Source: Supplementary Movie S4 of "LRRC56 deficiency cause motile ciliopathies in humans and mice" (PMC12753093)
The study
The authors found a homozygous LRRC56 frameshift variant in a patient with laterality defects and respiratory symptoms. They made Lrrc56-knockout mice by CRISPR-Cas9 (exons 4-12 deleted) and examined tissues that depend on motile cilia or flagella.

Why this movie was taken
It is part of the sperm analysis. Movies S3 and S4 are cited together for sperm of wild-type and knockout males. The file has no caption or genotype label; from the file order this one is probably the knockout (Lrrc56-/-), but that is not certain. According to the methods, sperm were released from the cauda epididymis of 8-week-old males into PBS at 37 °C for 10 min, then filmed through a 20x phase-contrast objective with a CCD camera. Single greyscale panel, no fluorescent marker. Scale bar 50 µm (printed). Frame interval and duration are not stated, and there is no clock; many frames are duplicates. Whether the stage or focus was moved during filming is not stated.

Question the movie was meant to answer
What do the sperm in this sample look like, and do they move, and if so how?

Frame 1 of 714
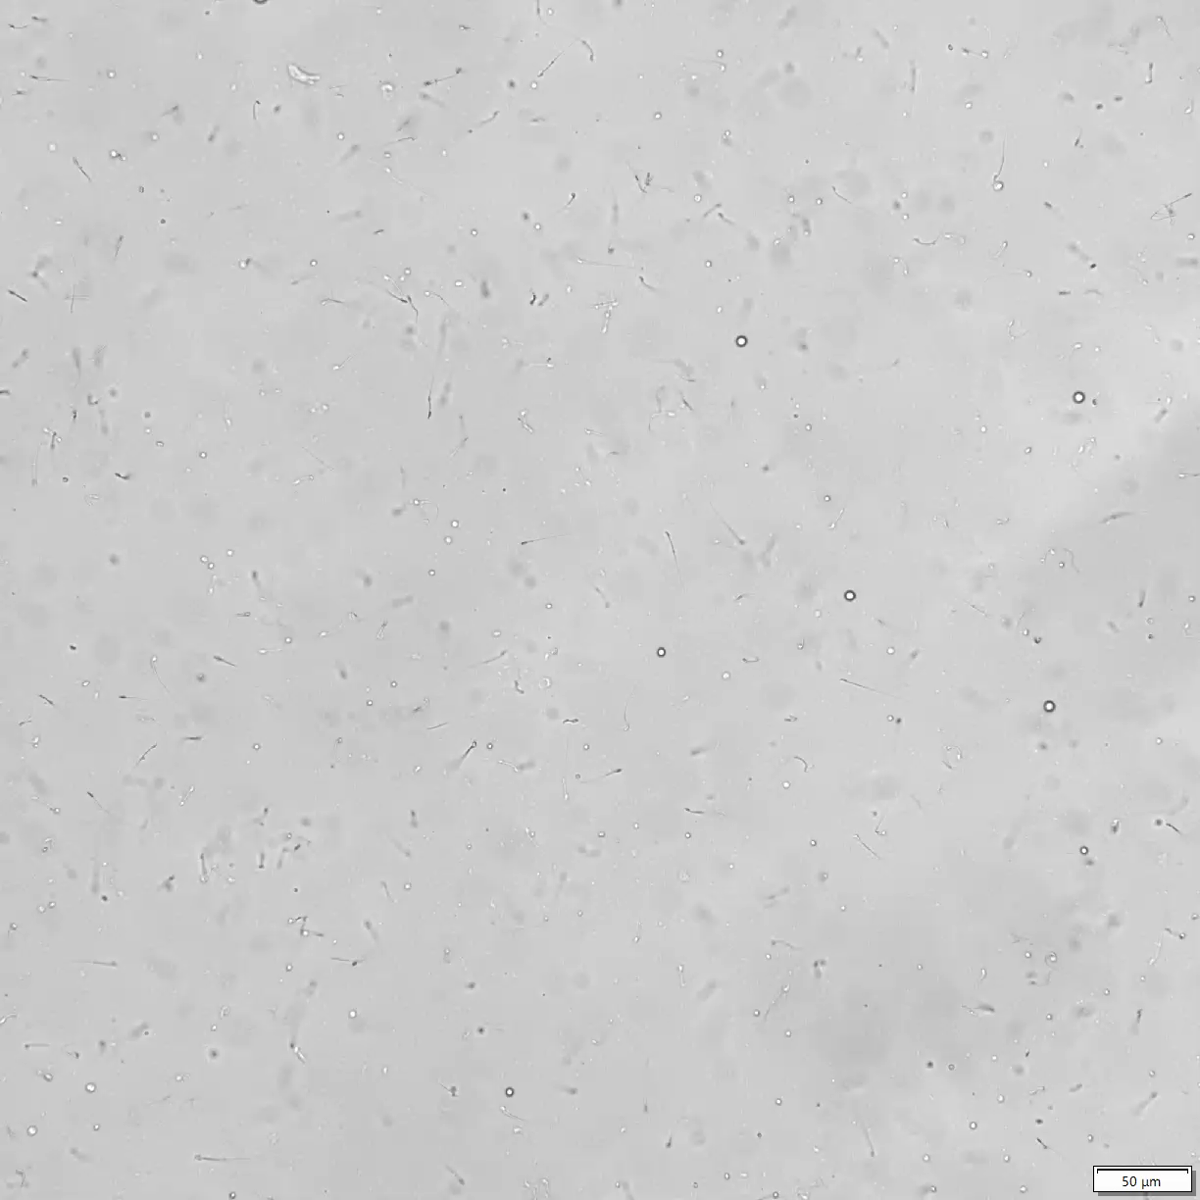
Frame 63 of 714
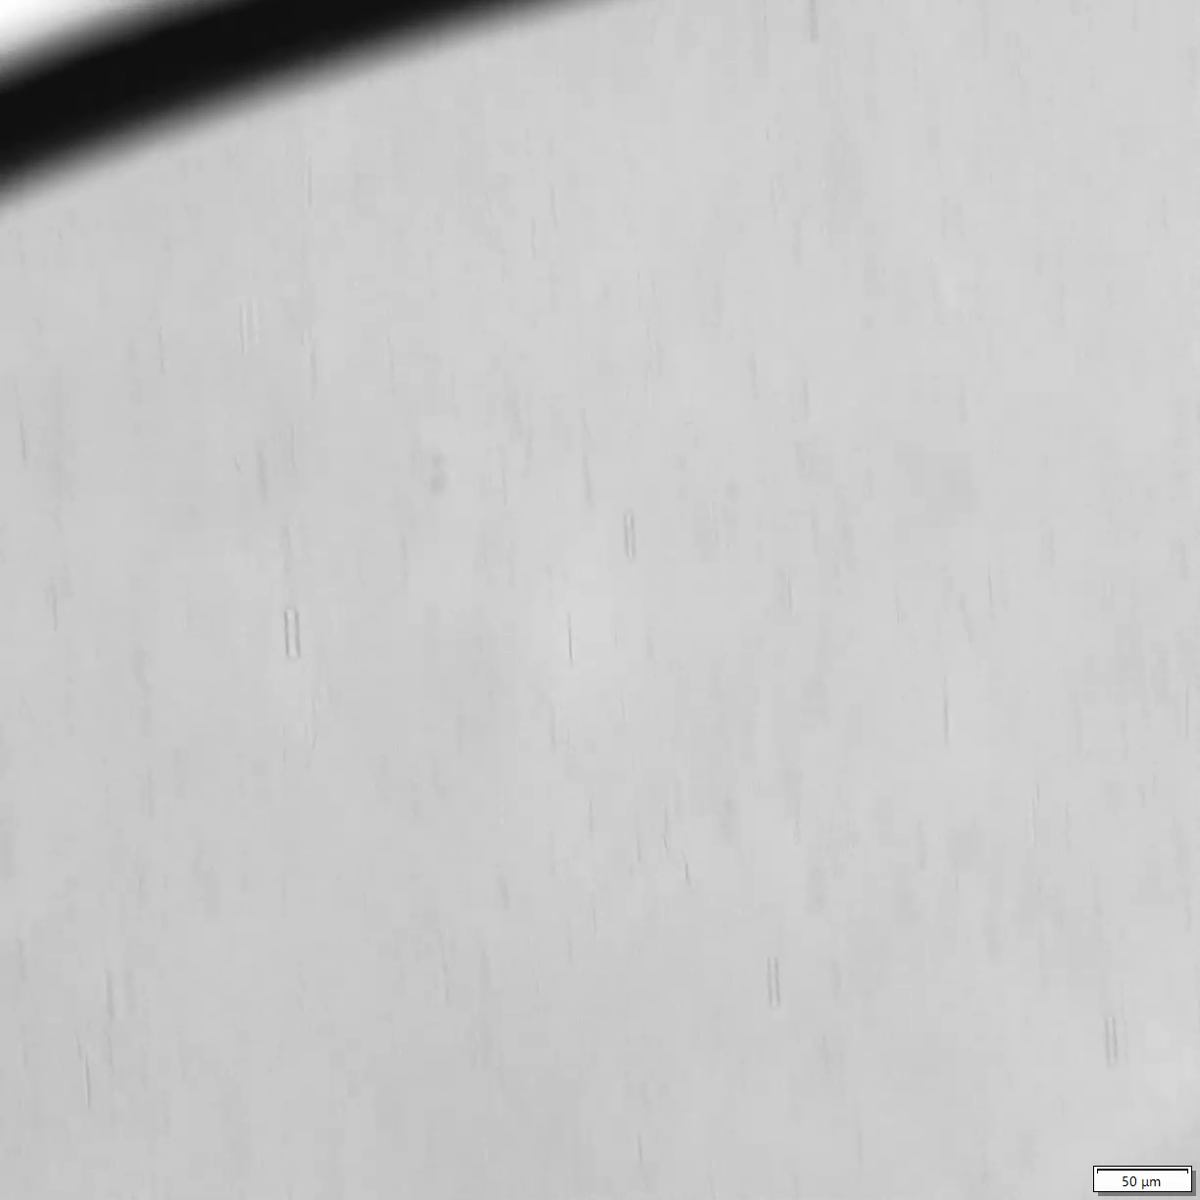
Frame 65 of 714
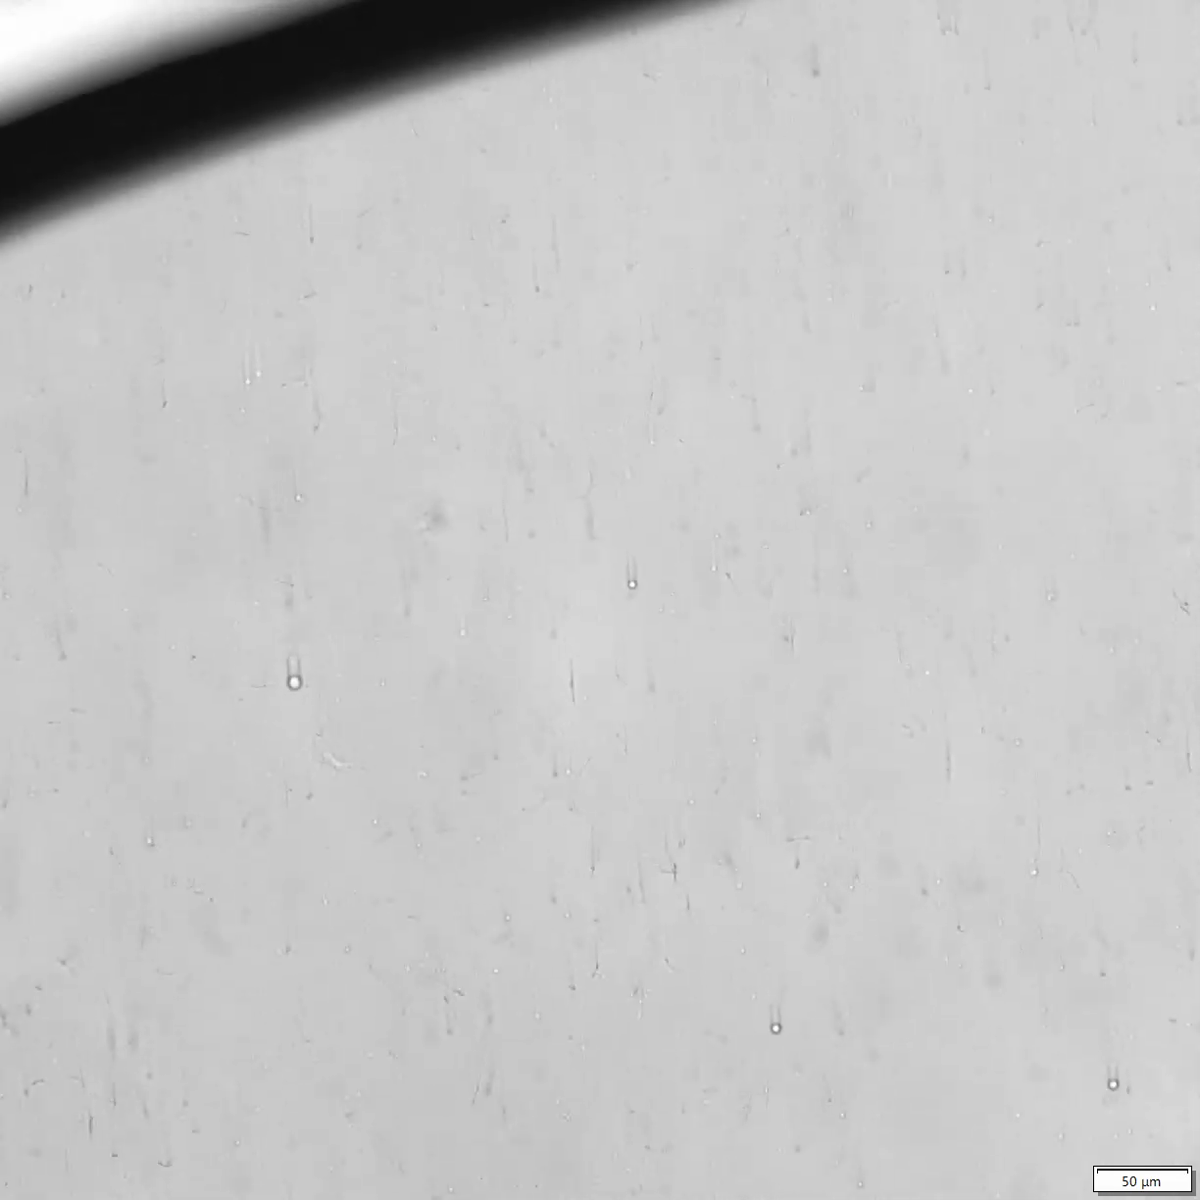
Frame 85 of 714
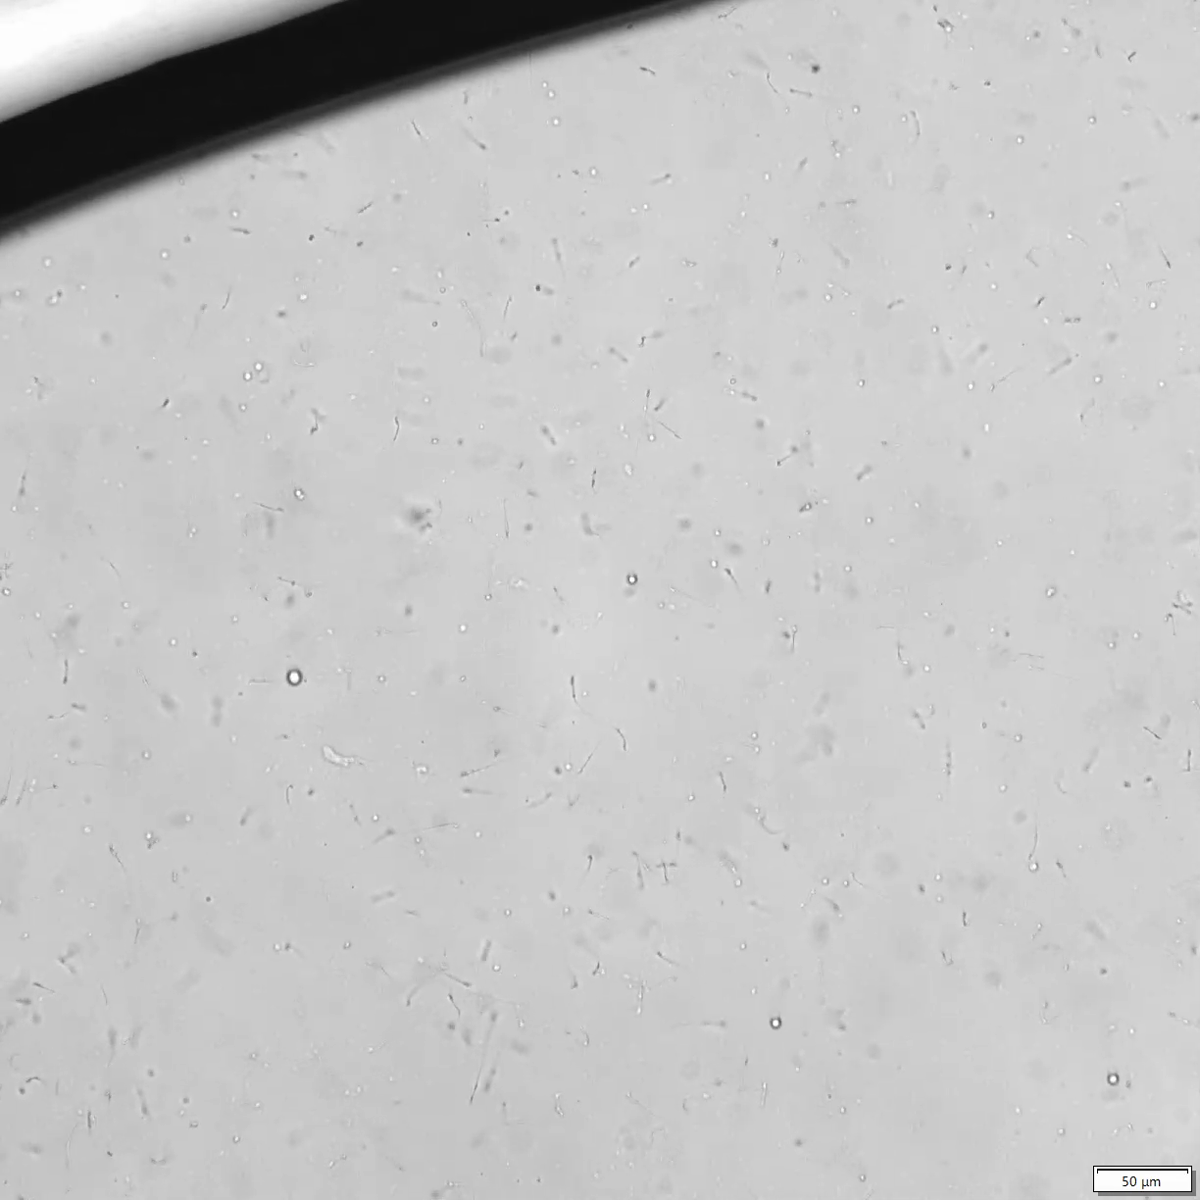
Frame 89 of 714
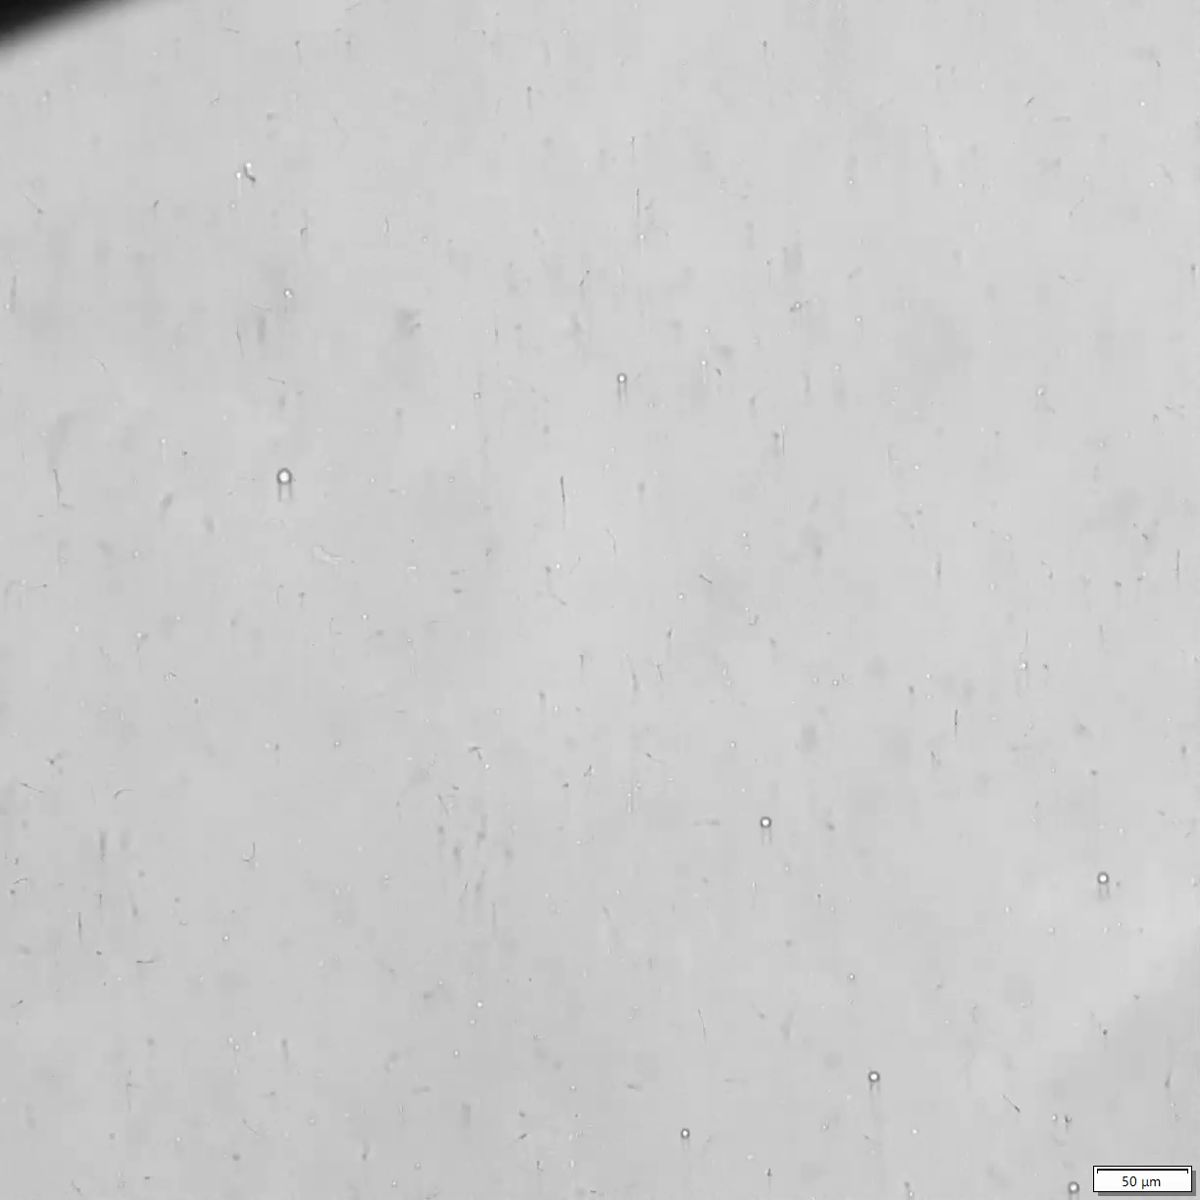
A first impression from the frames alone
Dense, dispersed and partly swimming sperm do not fit the presumed knockout label; this is more probably the wild-type movie. Seen: about 100 distinct sperm-like cells per field, mostly straight or gently curved, with about 40% changing pose or place in each long rest and at least two sperm travelling 37 and 75 µm past fixed neighbours. From the earlier notes: companion movie S3 shows only about 15-20 cells per field, many coiled or stubby, and none of 16 followed changed. Known: another Lrrc56 knockout line has about 30% of normal counts with coiled, short and bent tails [PMC11832119]. Inference: file order does not match genotype order. If this really is the knockout, the result is more surprising, because mouse sperm without LRRC56 would then still form flagella able to beat and swim.

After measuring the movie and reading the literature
The swimming-sperm movie is very probably the normal mouse
Movie S4 shows a dense sample of mouse sperm, some beating and swimming, while the paired Movie S3 shows sparse, stubby, motionless sperm, so S4 is very probably the normal control and S3 the knockout, as the paper's own graphs predict.

First, what cannot be tested: neither file carries a genotype, there is one movie per condition, and frame interval and dilution are not given. The label is inferred by matching the movies to the paper's plots.

Mouse sperm without LRRC56 should, by this paper's account, be few, deformed and still. Sperm in Movie S4 are not. In its two long rests, with the stage still, 50 of 123 and 50 of 126 elongated objects changed pose or place, and 11-29% did so in nine shorter rests. In S3 none changed in any of nine rests of 7-15 such objects. The result held across detection thresholds, apart from one S3 object of 42 at the loosest. Change in S4 grew with elapsed frames, as real movement does and fixed noise does not. Shifting S3 artificially by 8 px made 19 of 20 objects score as changed, so the test could have seen movement.

Eight automatic tracks in S4, and none in S3, travelled over 20 µm fairly straight. The one I checked by eye, 50 µm, is uncertain across a loss of focus. Another cell beats beside fixed neighbours. The longest S3 track, 8.8 µm, lies on a cell that does not move.

Several measurements limit this. Only about 6 of 13 S3 objects in the rest inspected are clearly sperm, and about a third of sampled S4 objects are blurred, so the 8-10 fold density ratio is approximate. Round objects in S4 also change, 34 of 182 and 34 of 156, so crossing and defocused cells add to the 40%. It is not a motility percentage, and it falls below the paper's 74%. The first reader's 75 µm track was not recovered.

Shape agrees with movement: long thin tails are common in S4, while clear S3 sperm are looped, beaded or short. The paper plots about 74% motile sperm in wild type and none in knockout, 11 against 0.6 million sperm, and shows short or coiled knockout tails. It cites S3 and S4 together without saying which is which and prints no movie legends. An independent knockout line has fewer sperm with similar tail defects.

Seen: S4 is denser and partly swimming; S3 is sparse, deformed and still. Inferred: S4 is wild type or another fertile control. Dilution could explain density but not movement or shape. Swimming LRRC56-null sperm would contradict the paper's own graphs; I put that at about 2%.

The first reader's main observation and reading hold, but the consequence is ordinary: the knockout label was a guess from file order, and the contrast is what the paper reports. What remains is editorial: unlabelled movies and apparently swapped Fig. 3F and 3G captions.

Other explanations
1. S4 is the knockout and some of its sperm swim: about 2%. It contradicts Fig. 3F, 3G and 4C, and would make S3 a sparse, motionless, deformed wild type.
2. S4 is a heterozygote: about 2%. Pixels cannot separate it from wild type; a control either way. No heterozygous sperm are shown in Fig. 3 or 4.
3. The density difference is only dilution: cannot be excluded for density, since the dilution of the motility samples is not stated. It cannot explain movement or tail shape.
4. Movement is drift, stage motion, focus or compression: rejected as the main cause. Neighbours stay fixed, shifts at most 0.5 px, directions differ, change grows with lag. Crossing and focus changes do inflate the count, as the S4 round objects show.
5. S3 looks still because its frames repeat or span less time: S3 updates about every 5-6 frames, but its particles drift, and S4 already shows 12/123 and 17/126 changed by lag 4 while S3 shows 0 at lag 38-55. Unlikely.
6. The knockout sample died before filming rather than being immotile by genotype: would explain stillness, not tail shape; not testable from the movie and does not alter the labelling.

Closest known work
PMC12753093 (opened; the source) is nearest: it plots the same normal/knockout contrast in sperm motility and count; it does not label the files. What is left as new is only the file label, not biology.
PMC11832119 (passages opened): another Lrrc56 knockout mouse (exons 4-5); infertile males, counts about 30% of wild type, absent/coiled/short/bent tails, disorganised axonemes. Same direction; no sperm motility measurement in the passages I read.
PMC11321045 and PMC12755065 (abstracts only, not opened): LRRC56 loss removes distal outer dynein arms in trypanosomes and Xenopus; no bearing on the label.

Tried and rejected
Mean frame differences could not be compared directly, because S3 has stronger compression and brightness steps. Spot jitter as a shared clock gave only a rough match, as many spots are stuck. File order in S1/S2 as a guide: inconclusive; both unlabelled, dominant bin 3.75 Hz in S1 (if 500 fps; perhaps drift) and 15 Hz in S2. Total object counts not used for density, since debris dominates S3. The earlier '0 of 20 S3 sperm' wording was narrowed after a contact sheet showed about half of one rest's objects are not sperm.

